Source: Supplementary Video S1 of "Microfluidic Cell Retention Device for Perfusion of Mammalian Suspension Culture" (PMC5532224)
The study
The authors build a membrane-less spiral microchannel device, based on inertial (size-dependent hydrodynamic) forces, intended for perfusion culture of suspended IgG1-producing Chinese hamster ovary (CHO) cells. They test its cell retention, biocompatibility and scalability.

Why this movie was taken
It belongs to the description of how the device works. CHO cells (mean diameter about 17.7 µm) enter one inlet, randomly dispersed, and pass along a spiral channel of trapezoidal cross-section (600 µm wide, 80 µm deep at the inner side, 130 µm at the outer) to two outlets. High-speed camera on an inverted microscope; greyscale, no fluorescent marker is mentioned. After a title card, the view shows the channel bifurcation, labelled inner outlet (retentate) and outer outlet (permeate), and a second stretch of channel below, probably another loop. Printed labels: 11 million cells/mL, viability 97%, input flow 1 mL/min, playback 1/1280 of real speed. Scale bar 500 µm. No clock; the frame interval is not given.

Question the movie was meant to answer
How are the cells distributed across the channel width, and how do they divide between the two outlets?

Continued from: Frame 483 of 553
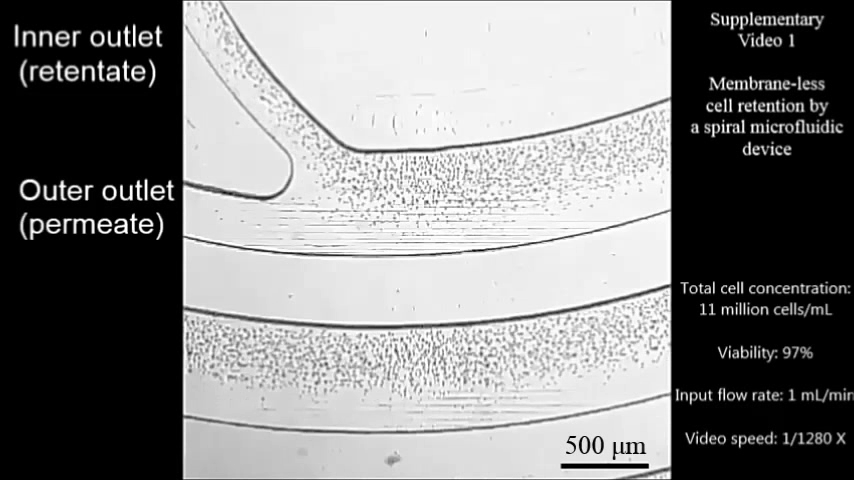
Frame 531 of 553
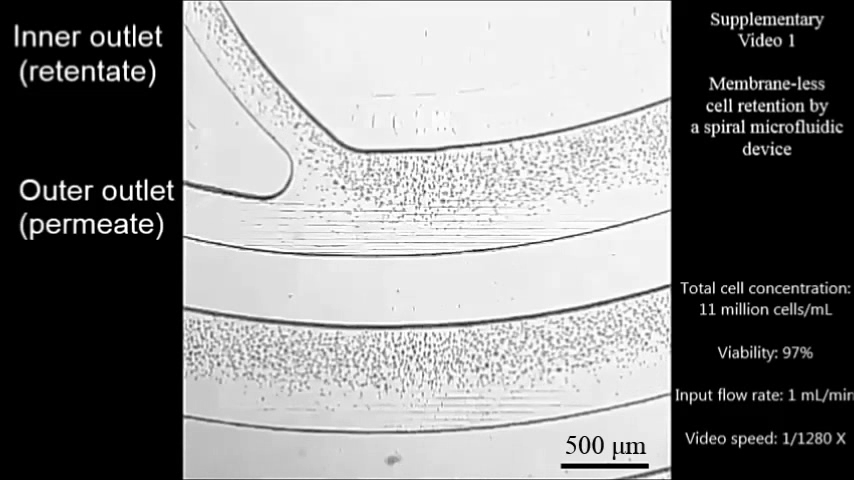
The CHO cells hold the same inward distribution and still leave mainly through the retentate branch, with no sustained change in either stretch. The sparse fringe persists in the final stretch: isolated cells keep arriving outside the dense band well upstream of the split, in varying numbers. This supports the view that they reach the bifurcation already displaced, through crowding, size differences or incomplete focusing.

A dark body, probably a large cell or doublet, ends about 250 µm upstream of the divider, already bending inward with the fanning flow. Cells around it thin out in the same place, consistent with streamlines drawing the band's outer part toward the retentate.

The last two bodies in the permeate branch leave the view and none follows them. At 30 frames per second playback, the flow shown now totals roughly 11 ms and 1,900 cells, of which about ten entered the permeate. Retention therefore stays near 99.5% at this density over that brief window, though the fixed streaks could hide a few more.

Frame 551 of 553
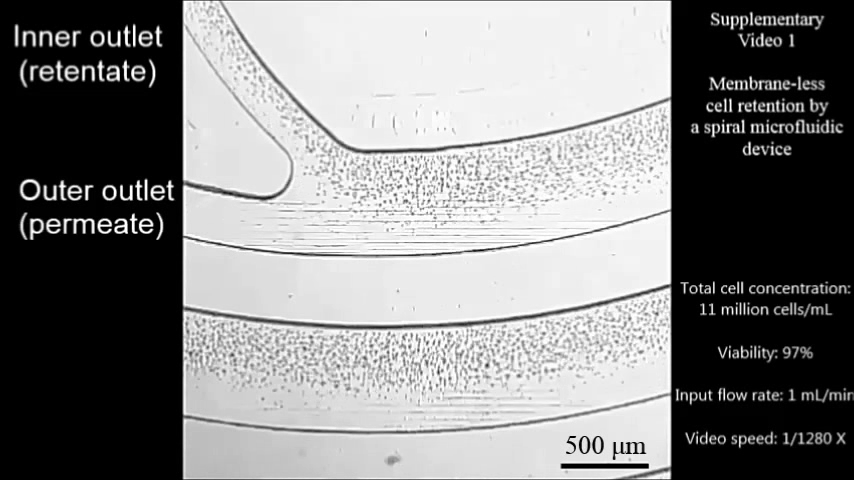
The CHO cells stay in the same broad inner band and still stream mainly into the retentate, and the permeate branch is briefly empty beyond its mouth. The loose fringe before the split is renewed by new cells but does not advance outward, so it is a steady feature of this crowded suspension. The large body swings inward beside the divider and is lost among cells heading for the retentate, while a small outer cell is still near the dividing streamline at the end, its outlet undecided.

The movie therefore answers its question: at 11 million cells/mL, cells travel inward and cell-poor medium, presumably with dissolved antibody, leaves outward, with a small leak from the outermost fringe. At 30 frames per second playback, that rests on about 11 ms and 2,000 cells, about ten of which entered the permeate.

The mechanism is less directly shown. The cells were already focused when first seen, so their migration from a dispersed inlet was not observed. With cell size poorly resolved, the balance of lift and Dean drag remains the best explanation rather than something these frames test.

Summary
The device retains antibody-producing CHO cells by hydrodynamics rather than by a membrane. In curved channels generally, lift and Dean drag balance at a position that depends on cell size, while dissolved antibody follows the fluid. The title card occupies the movie until about frame 119. By frame 123 the cells are already gathered in a dense, disordered band over roughly the inner 60% of the width, in both the final stretch and the neighbouring loop. From then to frame 551 cells are continually replaced, yet the band shows no sustained shift and turns into the retentate branch. A sparse outer fringe varies as uneven groups are carried past. Its outermost cells leak: about ten cell-sized bodies drift slowly into the permeate. One cell stalls on the divider (frames 175–218) and then slips round its tip into the retentate by frame 237; one outlying dark body is drawn into the retentate between frames 367 and 420. No clock is shown; if playback is 30 frames per second, the visible flow lasts about 11 ms and carries about 2,000 cells.

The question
The cells are concentrated in the inner part of the channel, with a looser fringe reaching about two thirds of the way across, occasional cells beyond it and almost cell-free medium near the outer wall. At the split nearly all enter the inner retentate branch. About ten of an expected 2,000, near 0.5%, enter the permeate, mostly travelling near the divider or in the inner half of that branch (for example frames 199–309, 218–439 and 377–516). A cell's outlet follows its position: those followed from beyond roughly four fifths of the width go to the permeate, those inside it to the retentate.

The movie answers clearly how the cells are distributed and how they divide, over a very short time. The leak is a lower bound, because fixed streaks could hide small cells. The movie does not show focusing from a dispersed inlet, or test the mechanism.

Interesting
First, the retentate gathers fluid from most of the width, including a cell-poor strip beside the divider (frame 243), and cells move about 1.1 m/s there against 0.1–0.2 m/s in the permeate (at 30 frames per second). This fits a reported retentate flow of up to 4.5 times the permeate flow in this device (PMC8470376). The wide margin probably buys retention by returning antibody-bearing medium. Confidence is fairly high for the leak and the uneven split, low for the antibody cost. Test: vary outlet resistance and measure cells and IgG1 in both outlets.

Second, dark bodies, perhaps doublets, clumps or large mitotic cells, travel outside the band or in its outer part (frames 147, 195, 367). One held about two thirds of the width for more than a millimetre before the split. If they are oversized, "bigger means further inward" fails for them, perhaps through shape or crowding. Confidence is low, since darkness may be optical. Test: DNA-stain cells, image at higher magnification, and compare G1- with mitosis-enriched cultures.

Third, the sparse fringe arrives already displaced and in uneven groups, and it supplies the leak. Crowding, small or dying cells, or incomplete focusing could explain it; leaked bodies look no smaller than their fringe neighbours here, but size is barely resolved. I am fairly sure the fringe exists, but unsure of its cause. Test: repeat at lower density and with live/dead staining, and compare cell size and viability between outlets.

